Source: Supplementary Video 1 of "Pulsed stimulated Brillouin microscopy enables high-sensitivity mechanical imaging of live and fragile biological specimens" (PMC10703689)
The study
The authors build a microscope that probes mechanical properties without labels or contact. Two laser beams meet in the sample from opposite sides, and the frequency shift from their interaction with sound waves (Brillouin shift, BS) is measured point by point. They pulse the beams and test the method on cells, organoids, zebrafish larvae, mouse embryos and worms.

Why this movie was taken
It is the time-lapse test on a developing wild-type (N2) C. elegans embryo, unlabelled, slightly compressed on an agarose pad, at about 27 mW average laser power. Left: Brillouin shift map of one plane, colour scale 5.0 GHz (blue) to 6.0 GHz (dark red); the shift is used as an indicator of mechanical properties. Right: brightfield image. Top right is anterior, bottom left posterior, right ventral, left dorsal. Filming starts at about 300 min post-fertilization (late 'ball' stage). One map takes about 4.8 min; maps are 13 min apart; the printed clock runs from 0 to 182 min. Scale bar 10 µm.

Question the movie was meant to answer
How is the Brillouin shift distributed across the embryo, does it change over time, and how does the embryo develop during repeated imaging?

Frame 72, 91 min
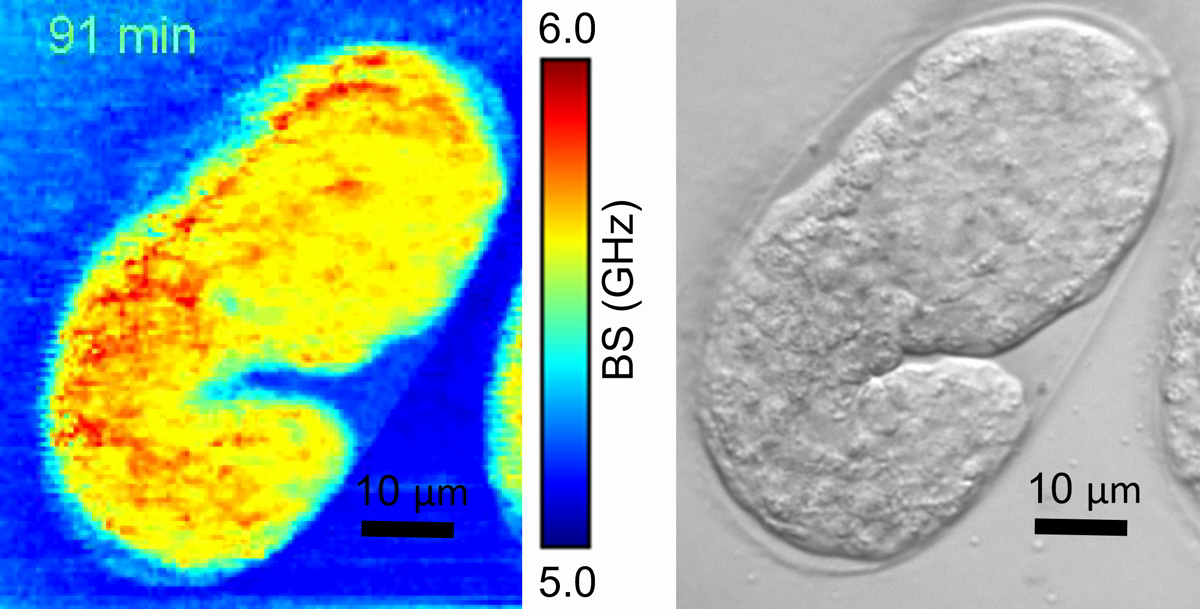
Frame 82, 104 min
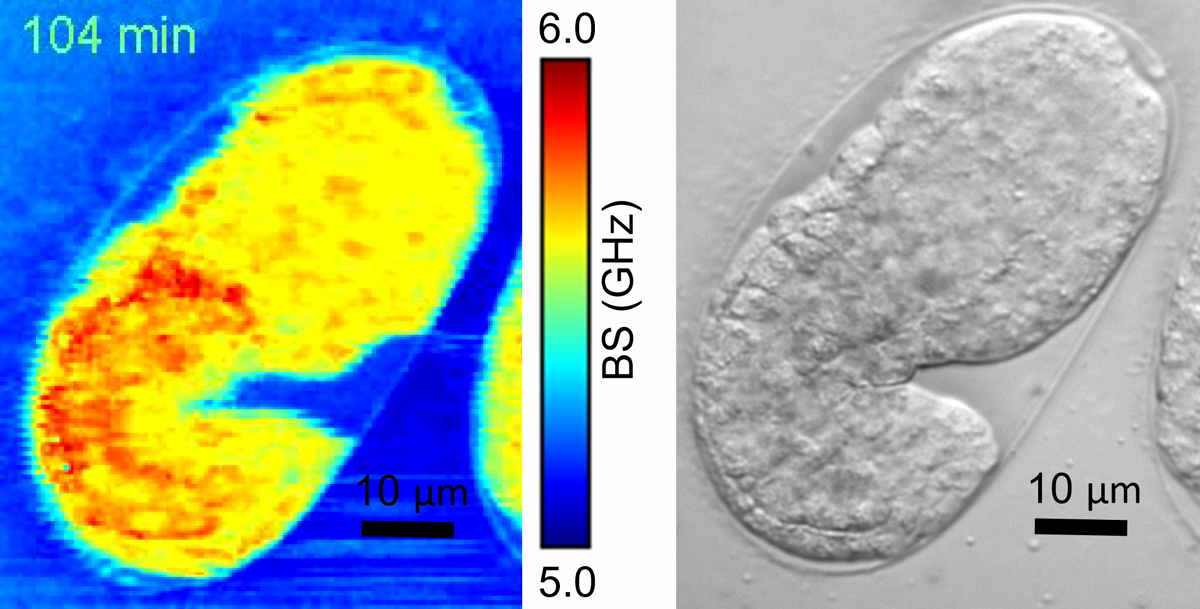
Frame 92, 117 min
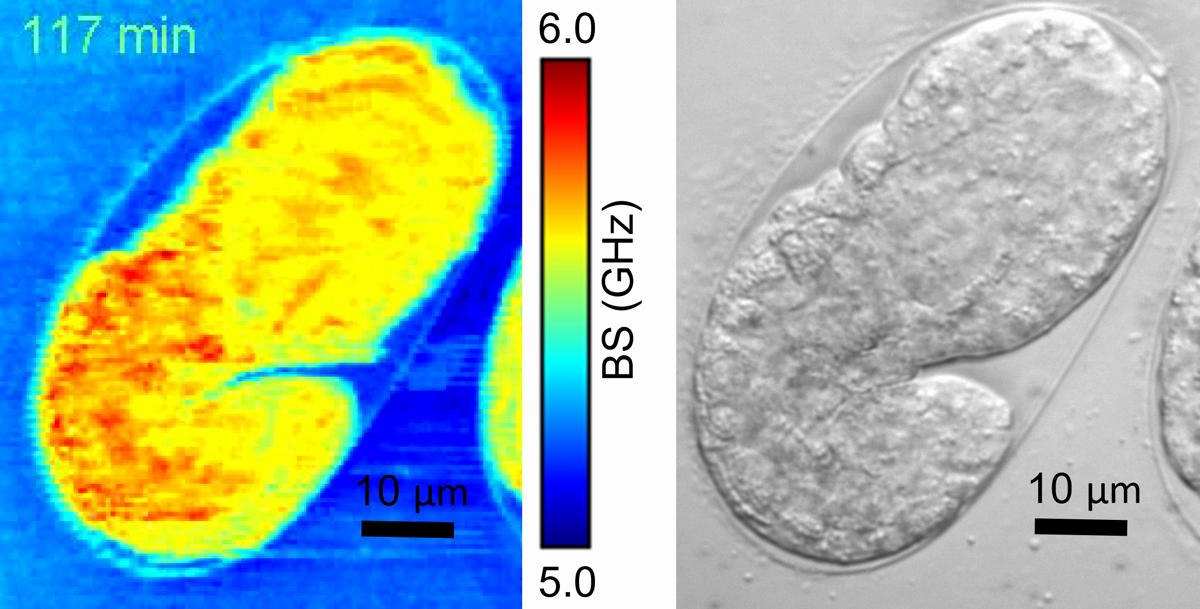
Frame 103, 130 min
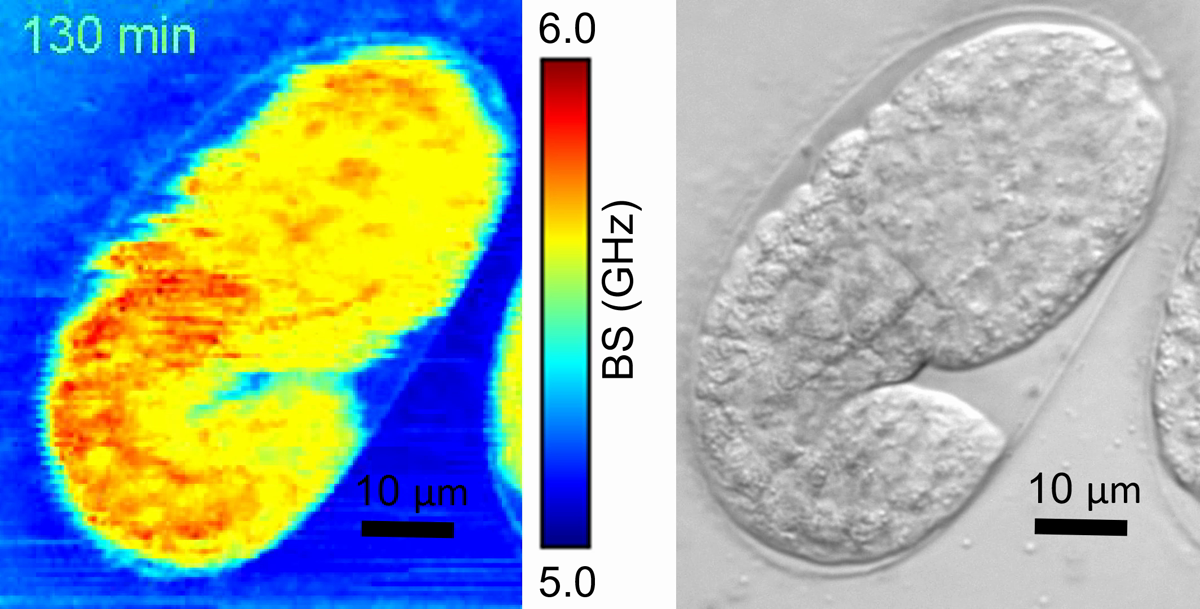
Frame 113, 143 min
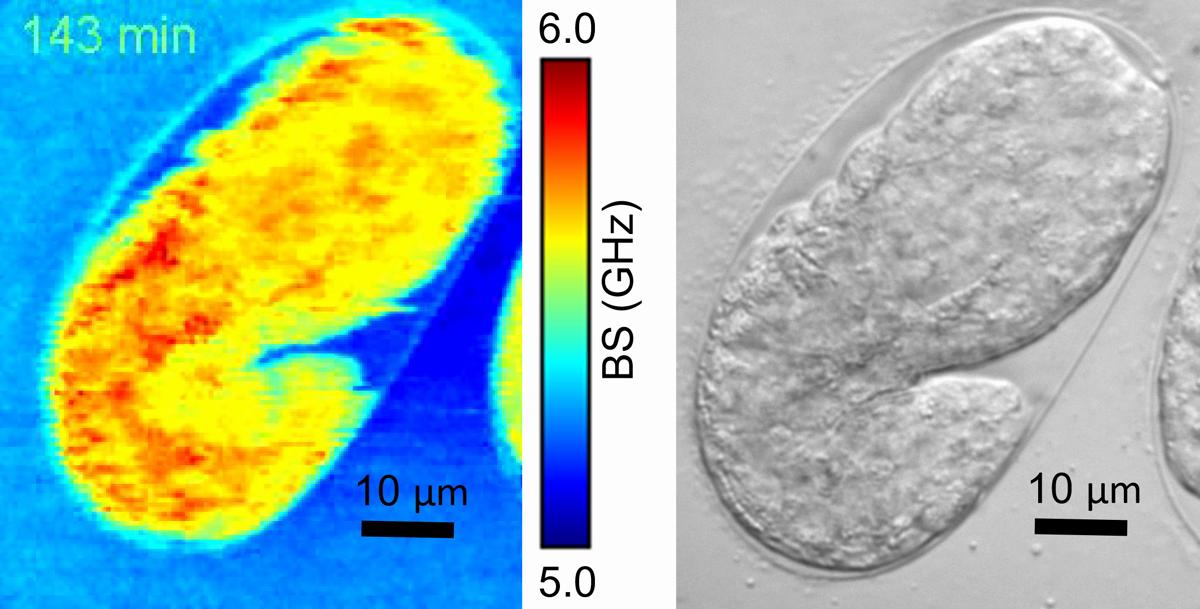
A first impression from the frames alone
Elongation stops abruptly near 1.5-fold after normal-looking ball-to-comma-to-1.5-fold shaping. The frames show the tail forming, curling and advancing until 91 min. After that the tip only moves back and forth, and at 182 min it is still about where it was at 91 min. From other work cited in the notes, wild-type embryos at 23 °C pass this stage in about 20 min, before the step that needs muscle. The stop is selective: folding before it looked healthy, and the body still changes posture afterwards. By inference, epidermal circumferential squeezing, or its anchoring, is held back. Possible causes are mechanical compression, accumulated light dose, low temperature, or a block that is not obvious in brightfield. This limits any claim that repeated mapping is harmless.

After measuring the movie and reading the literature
Worm embryo lingers near 1.5-fold while being mapped
In the one embryo filmed (1 of 1), folding ran at a near-normal pace and lengthening then slowed strongly for the last 91 minutes, at a stage that normally takes about 20 minutes; the cause is untested, and the authors say all imaged embryos later hatched.

First, what is missing. This is one embryo (1 of 1) in one plane, with no second movie, no unmapped sibling, no stated temperature and no film to hatching. The cause of any delay is therefore untested, and so is the recovery of this particular embryo.

A C. elegans embryo lengthens by squeezing its epidermis around the body. The step from bean to 2-fold depends mostly on epidermis, and muscle twitching starts at about 1.7-fold. The first reader saw this embryo fold normally and then stop abruptly at 1.5-fold.

Slowing is seen. The tail tip advanced at 0.22 um/min from 39 to 91 min and at 0.04 um/min from 91 to 182 min, while swinging by 6-8 um. Adding 1 um of error to every landmark did not reverse this in any of 5000 resamples. The midline gained about 9 um in the 26 min before 91 min and about 2.4 um in the 91 min after it.

An abrupt stop is not seen. 91 min is a local high of the swinging tail. From 104 min on, the tip still advances at 0.078 +- 0.033 um/min, about a third of the earlier rate. Midline error allows up to about 9% more length. The head in the Brillouin map narrowed a further 7-9%, although brightfield does not clearly confirm this. So elongation was slowed, and whether squeezing was held back was not tested.

How unusual is it? Wild type at 23 C spends 21 min at 1.5-fold, after 28 min of ventral enclosure and 16 min of rotation. Here bean to 1.5-fold took about 65-78 min, but the embryo then stayed near 1.5-fold for at least 91 min. A uniformly cool slide would slow all stages alike. That the delay is concentrated at one stage is an inference from staging by eye. A roll of the compressed body remains the main rival.

The source paper prints all these time points in Fig. 5, ends its description at '1.5 fold', and does not measure or comment on the slow phase. It states that all imaged embryos (n = 3) twitched, passed 4-fold and hatched. The Reporting Summary and the rebuttal pages add nothing on timing.

The nearest known paper, PMC12608371, reports longer 1.5-fold stages in ajm-1 and clk-1 embryos. What is left as new is one wild-type case under mapping and compression. It is a modest caution that hatching alone does not prove normal timing. Mapped and unmapped siblings on one temperature-controlled slide, with and without compression, in 3D, would decide it.

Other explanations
1) Roll, or lengthening out of the plane (about 0.25). For: compression is said to cause stereotypical turns; the tip swings 6-8 um; midline error is large; the map head narrows. Against: tail and crotch stay in focus in brightfield to 182 min, area is flat.
2) Uniformly slow development, e.g. cool slide (about 0.15). For: temperature not stated for worm embryos. Against: earlier stages only modestly slow (inference from staging by eye).
Causes of the slowing, if real, none tested: 
3) compression or sealed mount (about 0.4): bead-spaced, Vaseline-sealed; but the same mount was present during normal-looking folding. 
4) cumulative laser dose (about 0.3): 7-8 maps precede it, and 250 mW CW destroys an embryo; but authors report hatching at 27 mW. 
5) faulty epidermis (about 0.1): dorsal outline lumpy; no marker, and hatching is reported. 
6) Display, splice or repeated frames: rejected; image pairs are distinct and Fig. 5 shows the same sequence.

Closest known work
Nearest: PMC12608371 (passages read). Wild-type 1.5-fold lasts 20.93 +- 1.04 min and 2-fold 10.62 min at 23 C on 3% agarose; 1.5-fold is delayed 31% by ajm-1 RNAi and 236% in clk-1. Same: a prolonged 1.5-fold stage read as timing. Differs: cause there is genetic, no mapping or bead compression. Left as new: only that 1 of 1 filmed wild-type embryo under mapping and compression shows it.
Also read in passages: PMC13072950, epidermis drives bean to 2-fold, twitching starts at 1.7-fold, muscle-inactive embryos stop at 2-fold, spc-1 pak-1 embryos reach 1.5-fold and retract (no retraction here). PMC5371431, epidermal stress drives 1.3-1.7-fold. PMC6514414, let-502 with microtubule loss, slow elongation and 2-fold arrest. PMC5769628, apical matrix and pak-1, 2-fold arrest. PMC11189629, muscle takes part after 1.7-1.8-fold.
Not opened: PMC10172129, low-phototoxicity line-scan Brillouin microscopy of embryos (title and opening only).
Eight searches gave no report of a 1.5-fold pause under Brillouin mapping or compression.

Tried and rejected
Drift correction by cross-correlation failed: it locked on the scale bar, then gave inconsistent patch shifts, so positions were anchored by hand. Row-jitter test for twitching: ventral-edge raggedness rises from about 0.2 um to 0.23-0.44 um after 117 min, but left and right edges show no coherent shift (correlations -0.31 to 0.31), so twitching is not shown. Neighbour as unmapped control: only its edge is in frame. Brightfield check of head narrowing after 91 min: not clearly confirmed. 'Abrupt stop' rejected: slow advance remains in the 104-182 min fit. 'Permanent arrest' is contradicted by the authors' hatching statement, which is text only. My first report said nine searches; the count is eight.

